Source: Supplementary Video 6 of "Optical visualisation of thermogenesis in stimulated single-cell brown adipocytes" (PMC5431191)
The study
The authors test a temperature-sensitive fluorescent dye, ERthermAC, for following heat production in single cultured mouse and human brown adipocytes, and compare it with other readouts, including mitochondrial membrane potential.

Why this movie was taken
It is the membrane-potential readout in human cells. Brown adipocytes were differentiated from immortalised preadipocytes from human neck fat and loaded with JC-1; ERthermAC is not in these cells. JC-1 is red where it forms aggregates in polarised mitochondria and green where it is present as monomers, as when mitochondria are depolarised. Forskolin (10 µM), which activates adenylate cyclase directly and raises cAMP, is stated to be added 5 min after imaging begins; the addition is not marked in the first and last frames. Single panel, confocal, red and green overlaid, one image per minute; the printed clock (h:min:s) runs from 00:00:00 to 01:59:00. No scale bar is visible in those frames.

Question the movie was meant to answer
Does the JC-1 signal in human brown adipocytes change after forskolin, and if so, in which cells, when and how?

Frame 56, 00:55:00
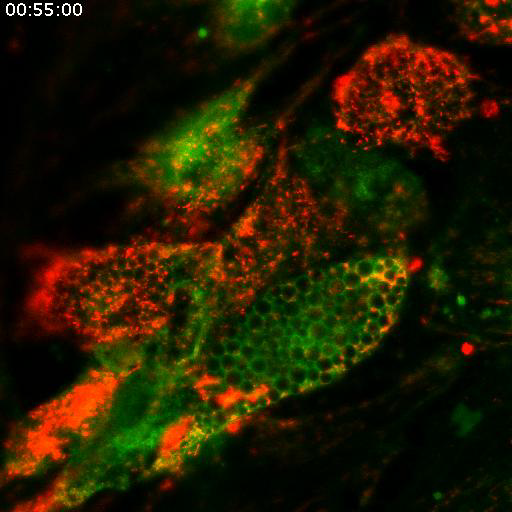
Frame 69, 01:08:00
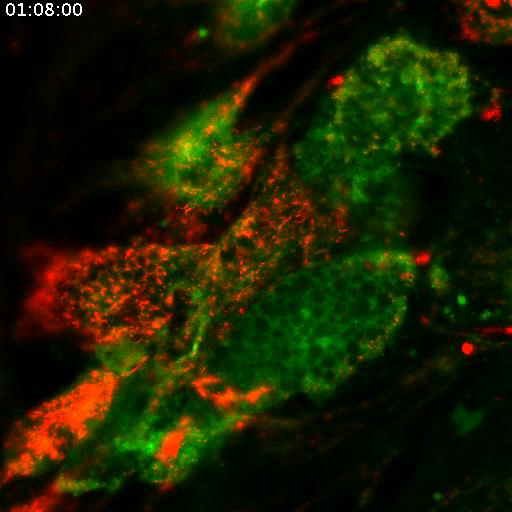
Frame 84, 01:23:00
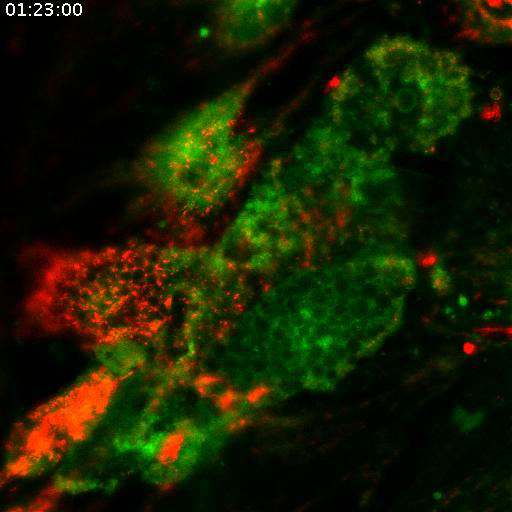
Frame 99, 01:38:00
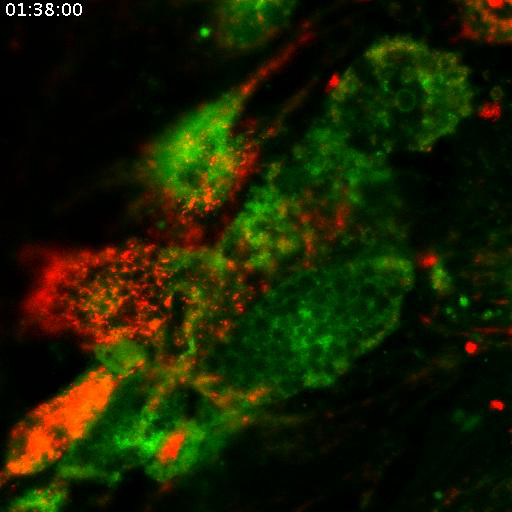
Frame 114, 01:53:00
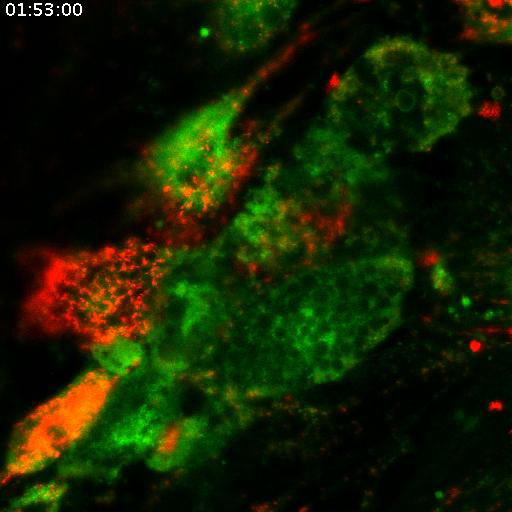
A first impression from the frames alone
Long, very variable delay followed by a whole-cell loss of mitochondrial potential lasting minutes. Frames: each cell keeps aggregates for about 42-102 min after the stated forskolin addition, then exchanges them for monomer within minutes to about ten minutes. None visibly recovers. Knowledge: forskolin raises cAMP within minutes, and cAMP-driven lipolysis in brown adipocytes is also fast, so delays this long and scattered are not explained by drug entry alone. Inference: a slowly accumulating quantity (free fatty acid, calcium, oxidant, ATP or substrate depletion, light dose) may cross a cell-specific threshold with positive feedback. UCP1 leak outrunning respiration and permeability transition both fit.

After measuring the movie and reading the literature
Human brown fat cells depolarise after scattered delays
In this one movie, 6 of 12 sampled regions of human brown fat cells lost their mitochondrial JC-1 signal abruptly, one cell at a time, about 43 to 104 minutes after a drug that switches on heat production; the source paper already plots this and leaves its cause open.

No vehicle, lipase, UCP1 or light-dose test exists for JC-1 in these human cells, so the cause is inferred. What is seen is narrower: in one field, 6 of 12 sampled regions lose JC-1 aggregates abruptly, 3 keep them, and 3 fade slowly without a step.

The six switch at about 49, 57, 60, 70, 85-93 and 108 minutes on the clock. The five fitted red falls take about 3 to 12 minutes and are far larger than earlier fluctuations in the same cells or in unswitched regions. Red timing agrees within a couple of minutes inside a cell while cells differ by an hour. None returns to its starting level, but two of six regain a little red. Some behaviour is not a clean switch: in the honeycomb cell green more than doubles before red collapses, two regions lose only about half their red, and part of the elongated cell fades for an hour after its step.

Scattered switching appears in all three other movies opened, one with JC-1 in mouse cells and two with the heat-sensitive dye. The paper's plots show no such drop with vehicle or in undifferentiated human cells, for the heat-sensitive dye, and an immediate JC-1 response to an uncoupler in mouse cells. That makes dye delay unlikely and light damage less likely. Starting brightness did not predict delay, but six cells are too few to tell.

The best explanation is staggered activation of heat production, with fatty acid from lipolysis driving proton leak through UCP1. It fits sustained oxygen use and mouse work in which a lipase inhibitor reduces depolarisation (PMC3983686). The first reader's threshold with feedback is possible but untested, and slow faders and the honeycomb cell's gradual first stage speak against one sharp threshold for all cells. Permeability transition in single cells is not excluded.

This is already in the source paper: Figure 6 uses this field, plots the traces and states that changes occur at different times in different cells. The Discussion leaves the basis of the staggering to further work. Mouse papers report delayed cells, a 17 +/- 10 minute lag and waves within cells. Only fitted timings and one two-stage cell are added. A human within-cell wave is above chance in both channels in one of five cells, which is not enough to claim it.

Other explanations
1) Phototoxicity or light dose (about 12%). For: JC-1 is a cyanine dye; no JC-1 vehicle series was found. Against: ERthermAC cells imaged every 20 s rather than 1 min drop over a similar clock window and not under vehicle, but that is another dye and one laser. Initial red brightness does not predict delay (Spearman 0.14, p=0.79, n=6), a test too small to exclude it; 3 of 12 equally scanned regions stay red. 2) Calcium-driven permeability transition (about 12%). For: abrupt and lasting; adrenergic drive opens the pore in NCLX-null mouse cells (PMC7334226). Against: NIM811 does not alter respiration in wild-type cells there; respiration is sustained in bulk. Not excluded in single cells. 3) Focus, thinning or bleaching (about 6% for the steps). Red falls while green rises in the same regions, which focus or bleaching alone would not give. It may well explain the slow fading, e.g. the top-edge cell (red -70%, green 58 to 59). 4) JC-1 kinetics: the lag-free FCCP response argues against it (mouse cells). Drug entry alone does not readily predict an hour of scatter between neighbours (inference).

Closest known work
Nearest: PMC5431191 (source, opened), same field and same finding; left as new are only the fitted per-cell times and the honeycomb cell's two stages. PMC3983686 (opened, passages): primary mouse brown adipocytes, norepinephrine with or without palmitate, TMRE; depolarisation in minutes as a wave, one fast cell and one delayed, Orlistat reduces it, repolarisation after washout; differs in species, drug and dye. PMC5518710 (opened, passages): mouse WT-1 cells, 17 +/- 10 min (n=14) before a rapid pH rise, then a wave with depolarisation. PMC5680398 (opened, passages): depolarising and hyperpolarising groups after norepinephrine; HSL phosphorylation does not predict which, UCP1 level correlates with heat. PMC7334226 (opened, passages): pore opening in activated NCLX-null cells.

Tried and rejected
Frame-shuffled null for the pixel detector matched or exceeded the data in 3 of 4 movies (main 0.62 against 0.44; Video 5 0.66 against 0.38; Video 1 0.52 against 0.35; Video 3 0.36 against 0.40). It mixes before and after states, so it is a poor null, but it means pixel fractions are not evidence; pre-step intervals and non-switching regions are used instead. Component lists in a check split cells, so they give time ranges only. Light-dose proxy (initial red against delay): no relation, n=6. Within-cell wave: above chance in both channels in 1 of 5 cells. A green step at minute 108 beside the wedge is probably spill-over, since red does not step there.

